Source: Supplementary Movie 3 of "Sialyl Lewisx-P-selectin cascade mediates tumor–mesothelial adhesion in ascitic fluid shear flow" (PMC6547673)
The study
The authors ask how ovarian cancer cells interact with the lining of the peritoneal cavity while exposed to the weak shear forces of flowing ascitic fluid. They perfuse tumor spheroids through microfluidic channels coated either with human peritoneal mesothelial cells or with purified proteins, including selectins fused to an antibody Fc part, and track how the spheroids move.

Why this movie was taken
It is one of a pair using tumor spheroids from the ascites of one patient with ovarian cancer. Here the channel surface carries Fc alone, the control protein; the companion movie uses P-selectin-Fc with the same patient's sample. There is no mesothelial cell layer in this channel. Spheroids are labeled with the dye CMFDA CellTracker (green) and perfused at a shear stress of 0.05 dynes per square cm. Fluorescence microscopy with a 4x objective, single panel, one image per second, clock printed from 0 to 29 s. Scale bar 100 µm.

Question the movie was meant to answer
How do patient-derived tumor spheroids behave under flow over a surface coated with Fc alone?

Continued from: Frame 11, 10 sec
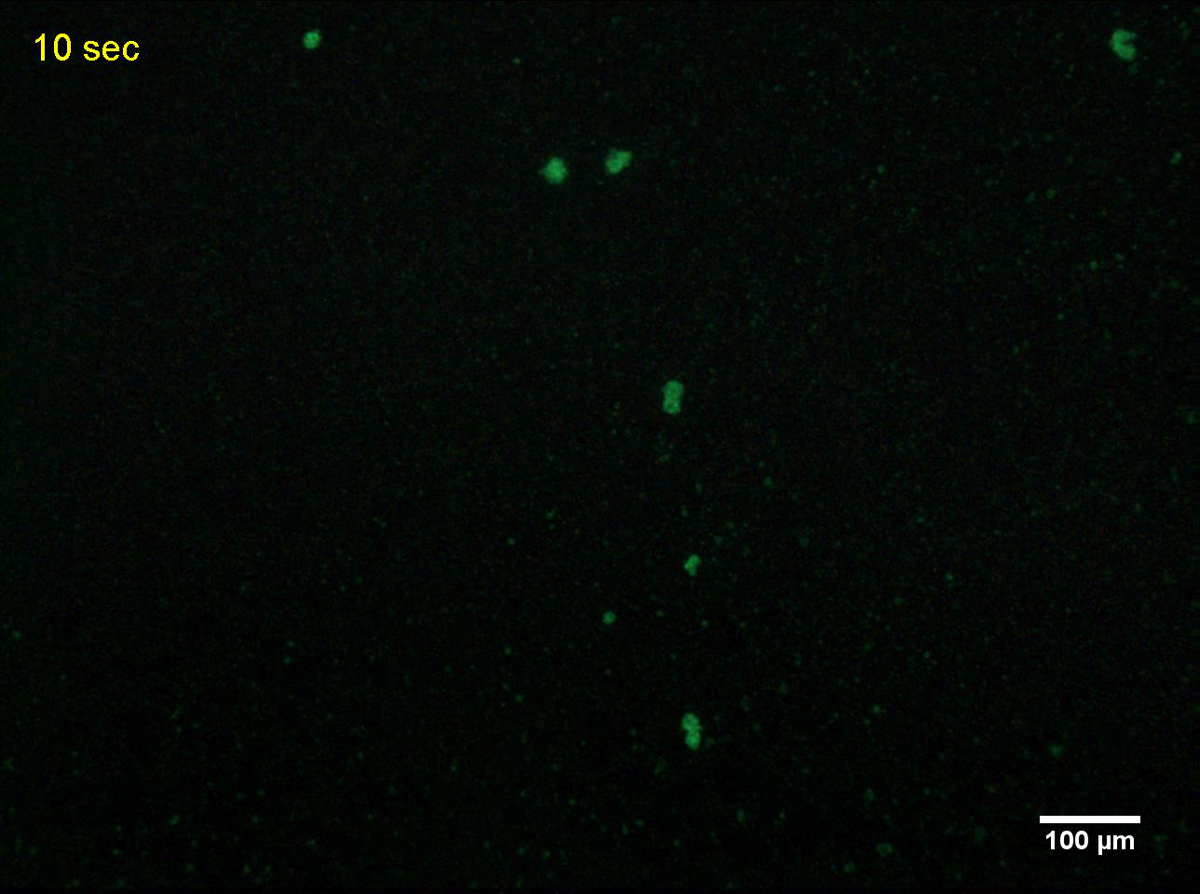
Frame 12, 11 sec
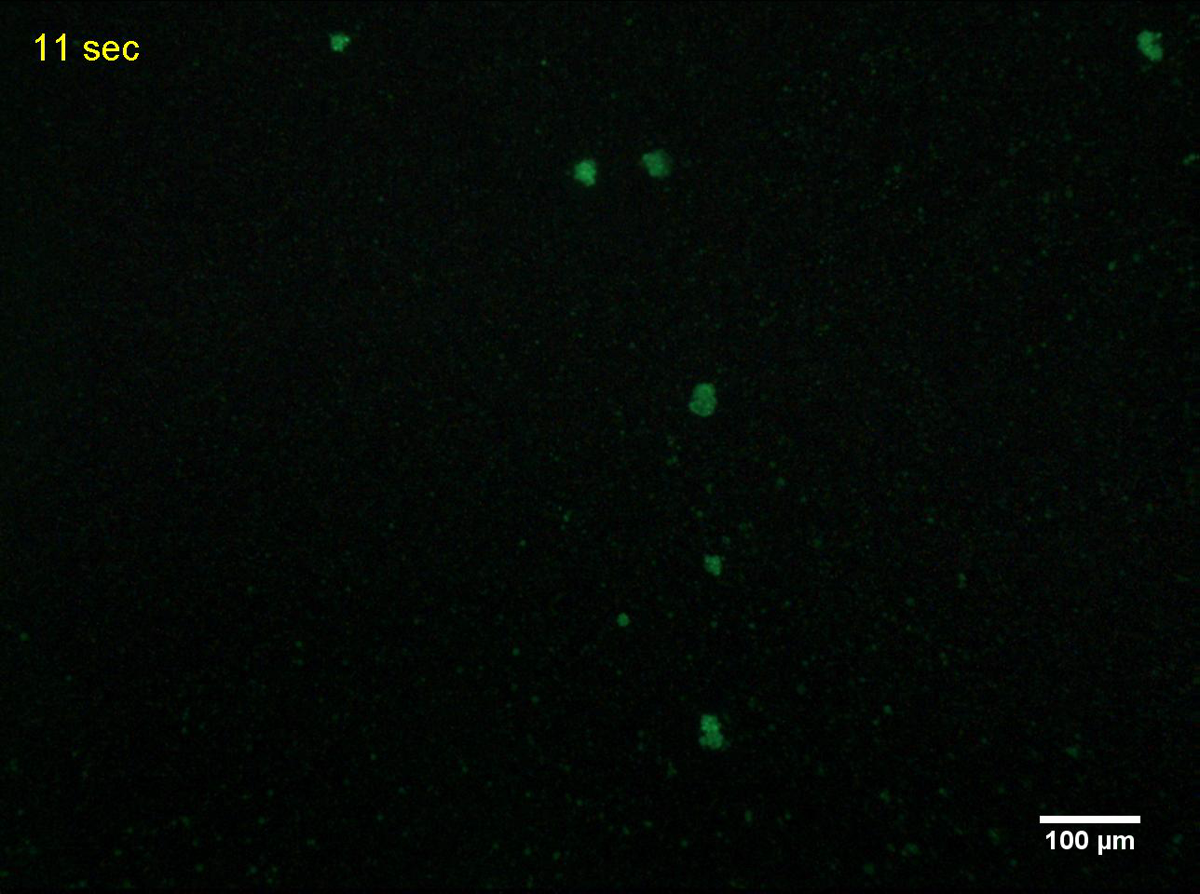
The flow still carries all eight spheroids over the Fc surface without arrest, though most slow down. The leading spheroid drops from about 39 to 27 µm/s, the central cluster's smaller neighbor from about 28 to 20, and the smallest body from about 20 to 14. Slowing across separated bodies again fits uneven perfusion or frame timing better than capture.

Two clusters resist this trend: the central one covers about 31 µm and the downstream member of the upper pair about 37 µm, and both present a broader face. The central cluster widens along the flow while keeping its cross-stream length, reversing its narrowing at 10 s, which strengthens the case for shear rolling it about a cross-stream axis. The pair member also looks dimmer as it broadens, probably because fewer dye-filled cells overlap in depth, though defocus could contribute. Orientation may therefore alter speed, but this is only a correlation. No cells visibly detach.

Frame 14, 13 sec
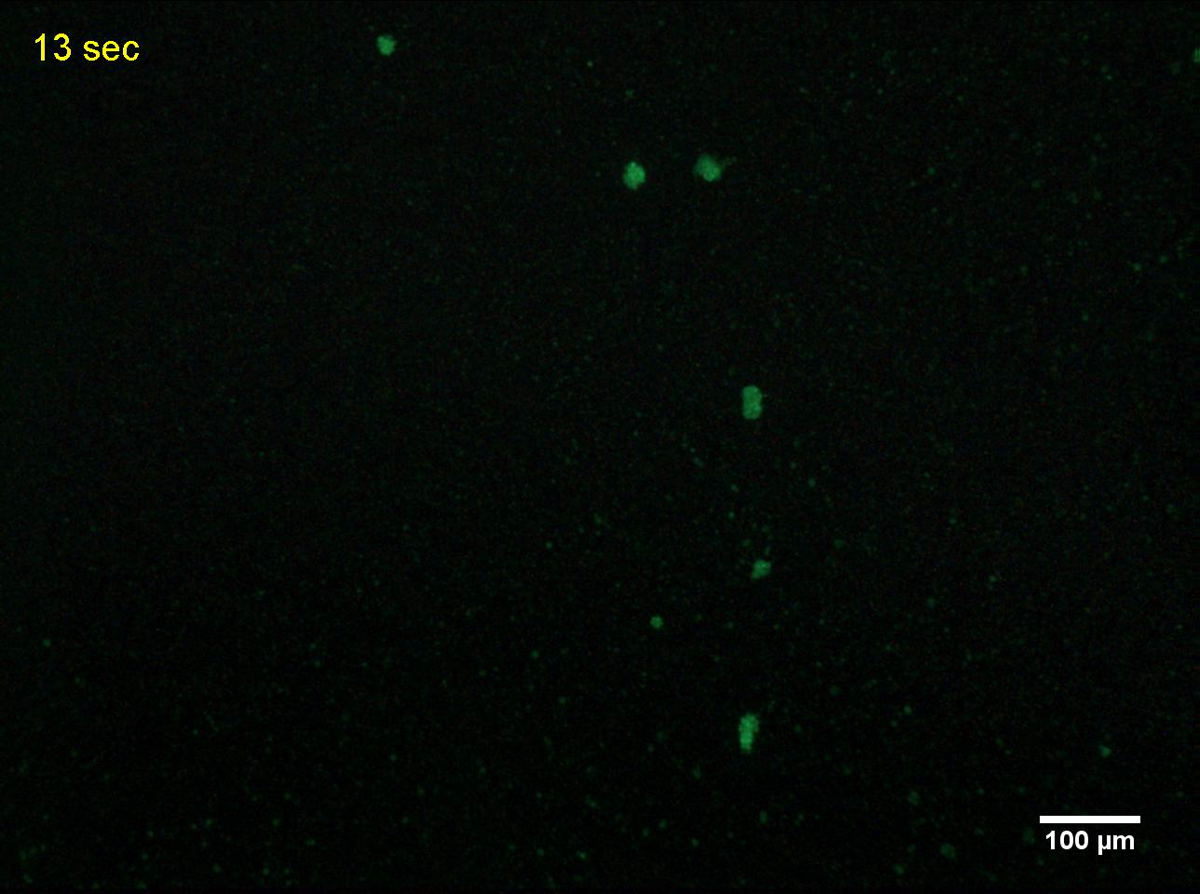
The Fc surface lets the leading spheroid go: it covers about 27 µm from 11 to 12 s and is mostly out of the downstream edge by 13 s, so its earlier slowing never became capture. The other seven also keep moving without arrest, most at about 16–32 µm/s.

The central cluster narrows along the flow again, keeping its cross-stream length, so narrow views at 10 and 13 s lie about 3 s apart with broad views between them. This fits a roughly half turn about a cross-stream axis, though one-second sampling could miss faster turning. Such turning could accompany free shear or light rolling contact. Its speed falls to about 22 µm/s, then recovers to 27 while it narrows, so my earlier suggestion that a broad face goes with speed gains little support.

The downstream pair member slows from about 32 to 21 µm/s and shows a faint projection on its downstream side, possibly a loosely held cell or matrix, or a passing speck. It points ahead rather than trailing like a tether.

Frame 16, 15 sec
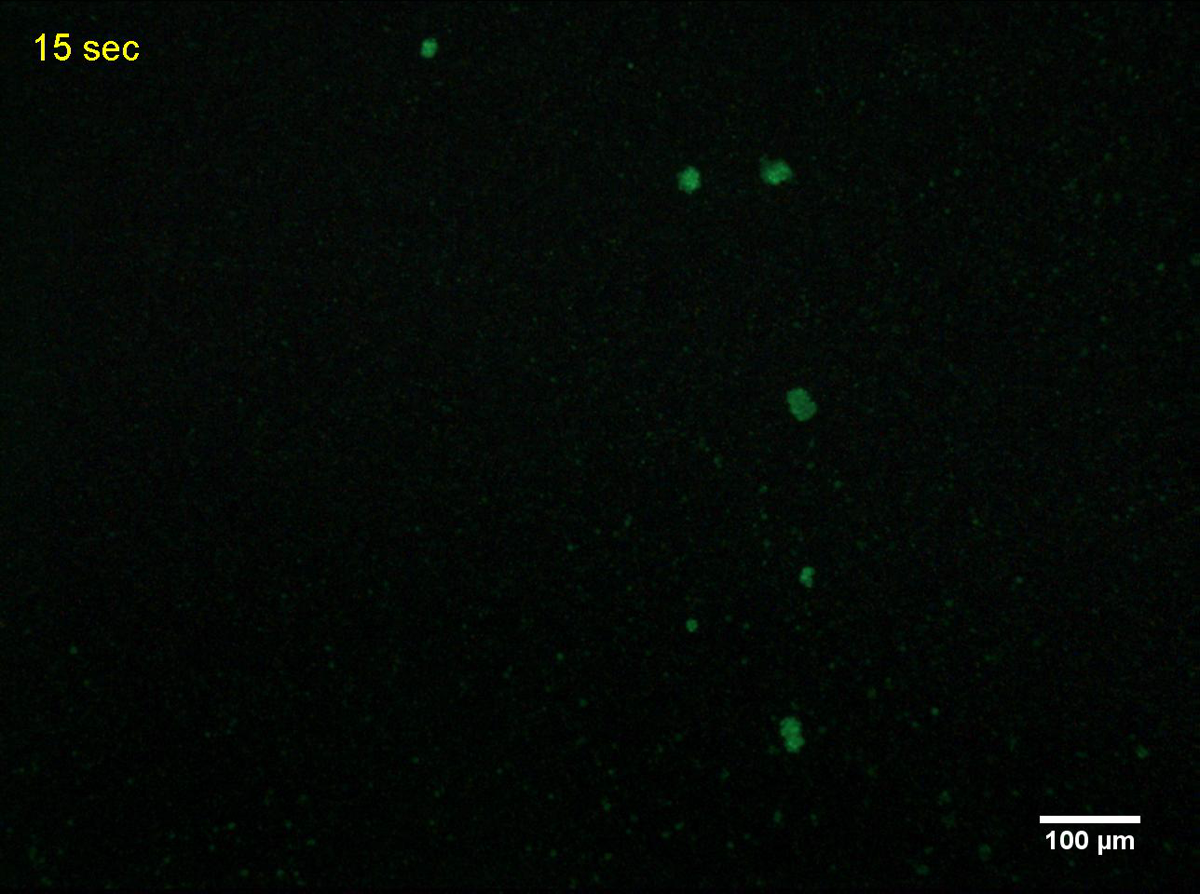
The Fc surface still lets all seven remaining spheroids pass. Over these two seconds six of them keep nearly steady speeds, about 17–29 µm/s. The exception, the downstream member of the upper pair, moves with its neighbor at about 27 µm/s, then jumps to roughly 42 while the neighbor stays near 28, widening their gap to about 87 µm. It compacts and broadens again, probably tumbling into faster fluid, though release from a weak contact could look similar. Its dim margin, prominent downstream at 13 s, lies upstream by 15 s, so it is more likely an attached lobe than a passing speck.

The central cluster broadens again at an unchanged 24–25 µm/s, supporting the half turn per roughly 3 s. If that rate is right, its rim swept only about 40 µm from 10 to 13 s while it traveled about 80 µm. It would then be slipping over a fluid film, not rolling with a grip on the floor, unless one-second sampling hides faster turns.

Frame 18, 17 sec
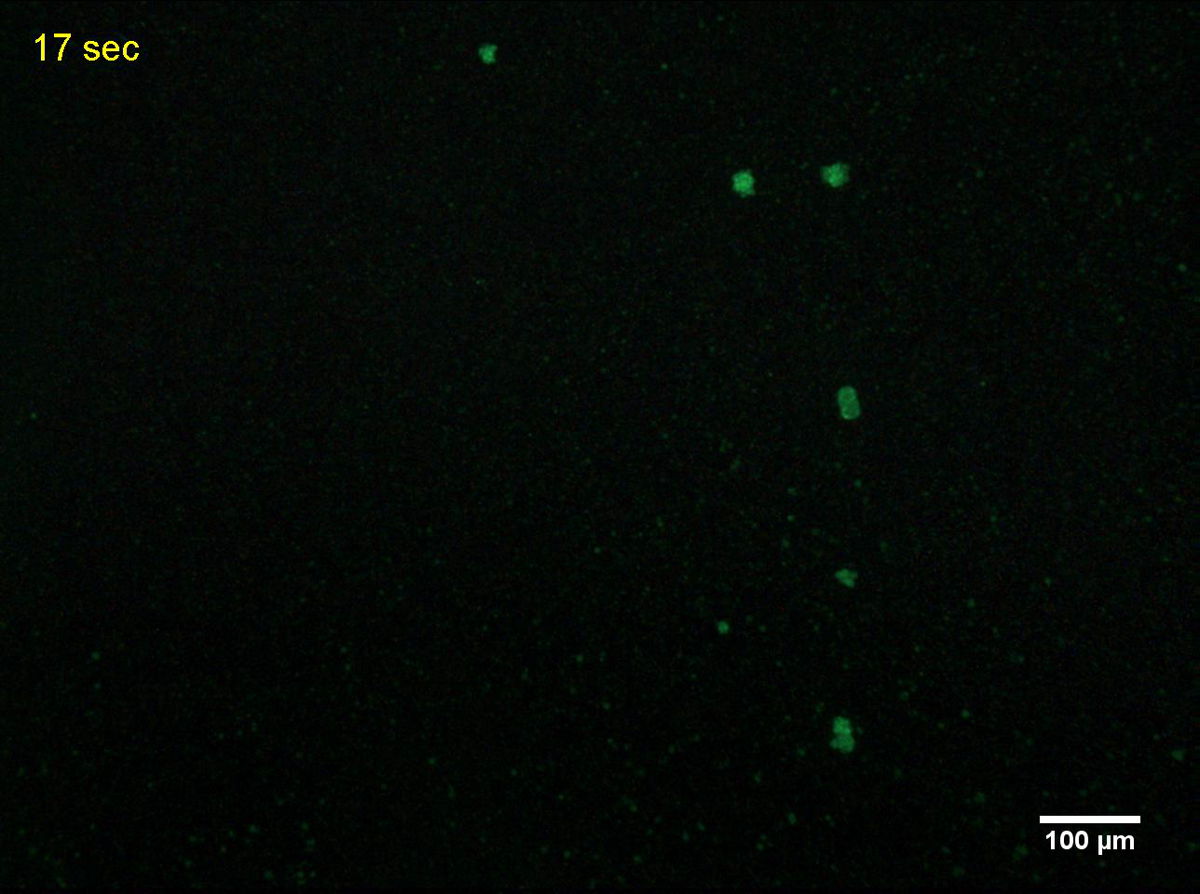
The Fc surface still holds none of the seven remaining spheroids; they keep drifting and tumbling. Averaged over the two seconds, they move at about 15–30 µm/s, with the smallest body slowest. The downstream member of the upper pair, which jumped ahead by 15 s, is back near 30 µm/s, and its gap to its neighbor stays near 90 µm. Its surge was therefore brief, and no hold followed.

The central cluster narrows again along the flow into a smooth two-lobed outline by 17 s, about 4 s after the last narrow view, so I would now put its half turn at roughly 3–4 s. It traveled about 95 µm in that time, around twice what its rim probably swept. In theory, unbound spheres near a wall in shear also travel about twice as fast as their rims turn, so adhesion need not be invoked. It dips to about 19 µm/s, then recovers to 27 as it narrows, much as at 11–13 s; orientation may modulate its speed after all.

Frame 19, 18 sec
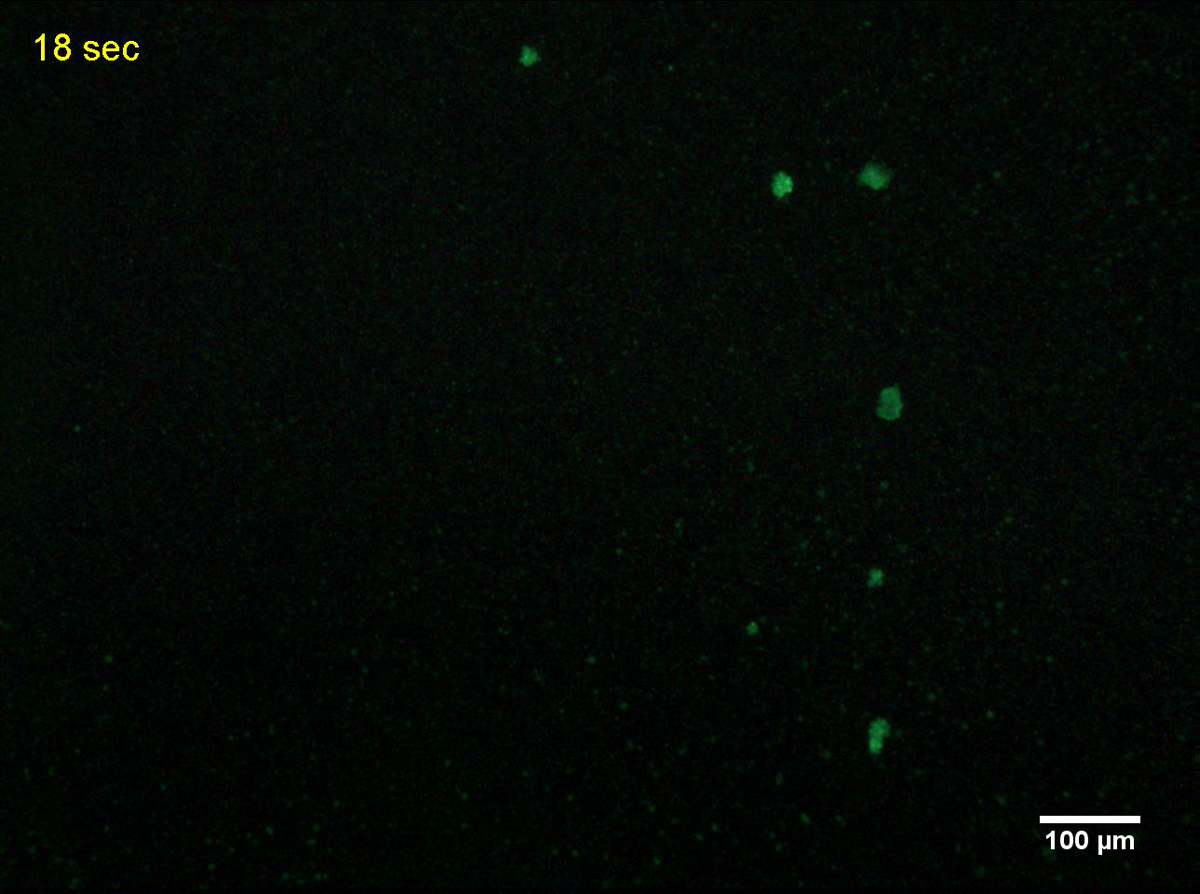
The Fc surface still holds none of the seven spheroids, and all of them speed up together. The larger clusters cover about 35–42 µm in this second, the central cluster's small neighbor about 29, and the smallest body about 29, roughly twice its recent rate. A shared jump across clusters this far apart again points to a perfusion pulse or uneven frame timing, not to many bonds breaking at once.

One labeled speck does the opposite. It is about 7 µm across, smaller than the smallest body tracked so far, and lies downstream of the cluster that entered at 1 s. After drifting at about 15–20 µm/s it covers only about 6 µm while everything else accelerates, so it has probably met the floor. It may be a small cell or a fragment.

The central cluster widens along the flow from its smooth two-lobed view to a broad, irregular face while largely keeping its cross-stream length, as expected if shear keeps rolling it about a cross-stream axis.

The downstream member of the upper pair turns broader, dimmer and softer-edged, probably by tumbling or rising slightly out of focus. It still matches its neighbor at about 38 µm/s, with their gap near 92 µm, so neither is held back. No cells visibly detach.

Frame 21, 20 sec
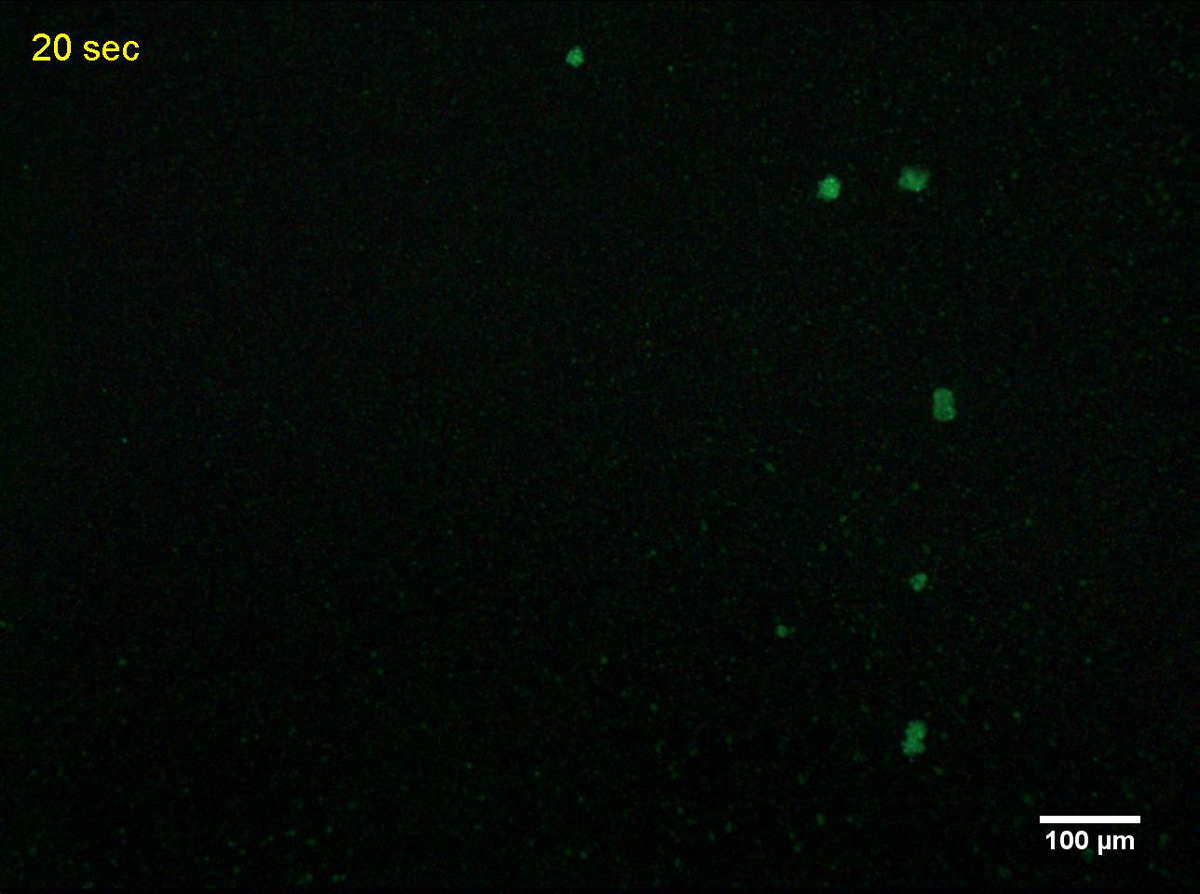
The Fc surface still holds none of the seven spheroids, but it does hold one small particle. The roughly 7 µm speck that slowed by 18 s has not moved in these two seconds while every spheroid passes on, so it is probably stuck to the floor. Nonspecific attachment to Fc would explain this, and such a small body also feels little drag.

The speed-up at 18 s fades across all the spheroids. They cover about 17–29 µm from 18 to 19 s and then about 12–24 µm; the smallest drops from about 29 to 17 and then 12 µm/s. This shared rise and fall again fits perfusion or frame timing better than capture. The downstream member of the upper pair, still showing the same broad, soft-edged face, slows slightly more than its neighbor, and their gap closes from about 92 to 84 µm, too little to indicate a tether.

The central cluster narrows by 19 s and widens slightly by 20 s, its cross-stream length preserved. That is only about 2 s after its last narrow view, so my 3–4 s half turn is not fixed. It traveled about 70 µm meanwhile, not far below the earlier 80–95 µm, so turning probably keeps pace with travel, as expected if the same shear drives both.

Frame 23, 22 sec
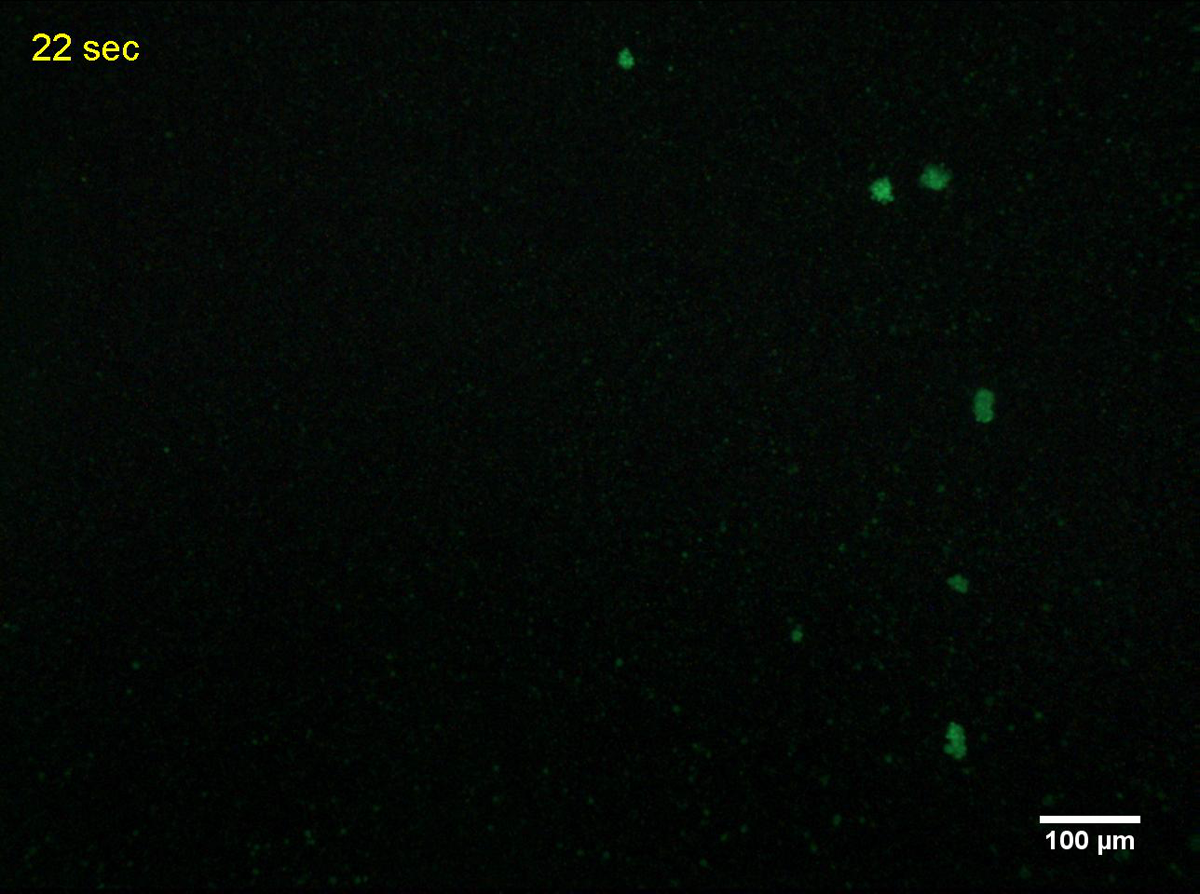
The Fc surface still arrests none of the seven spheroids, but the downstream member of the upper pair now slows sharply on its own. It covers about 15 µm from 20 to 21 s, while its neighbor speeds up to about 31 µm, and only about 6 µm in the next second against the neighbor's 21, so their gap closes from about 84 to 53 µm. In the first second the other larger clusters hold their speed or gain, so perfusion cannot explain the lag. In the next most of them slow by about a third, which explains only part of its deeper drop.

Its broad, dim face has hardly changed since 19 s, so its tumbling had probably nearly ceased before its travel slowed. A lobe dragging near the floor could do this, and brief nonspecific contact is now a more serious possibility. My earlier idea that it had risen out of focus fits poorly, because faster fluid should then have carried it ahead. The smallest body also lags on its own, falling from about 12 to 8 µm/s while the others gain, so it too may have dipped into slow fluid or brushed the floor. The captured speck stays put.

The central cluster widens slightly and then narrows, still intact, as it continues to turn at about 24, then 17 µm/s.

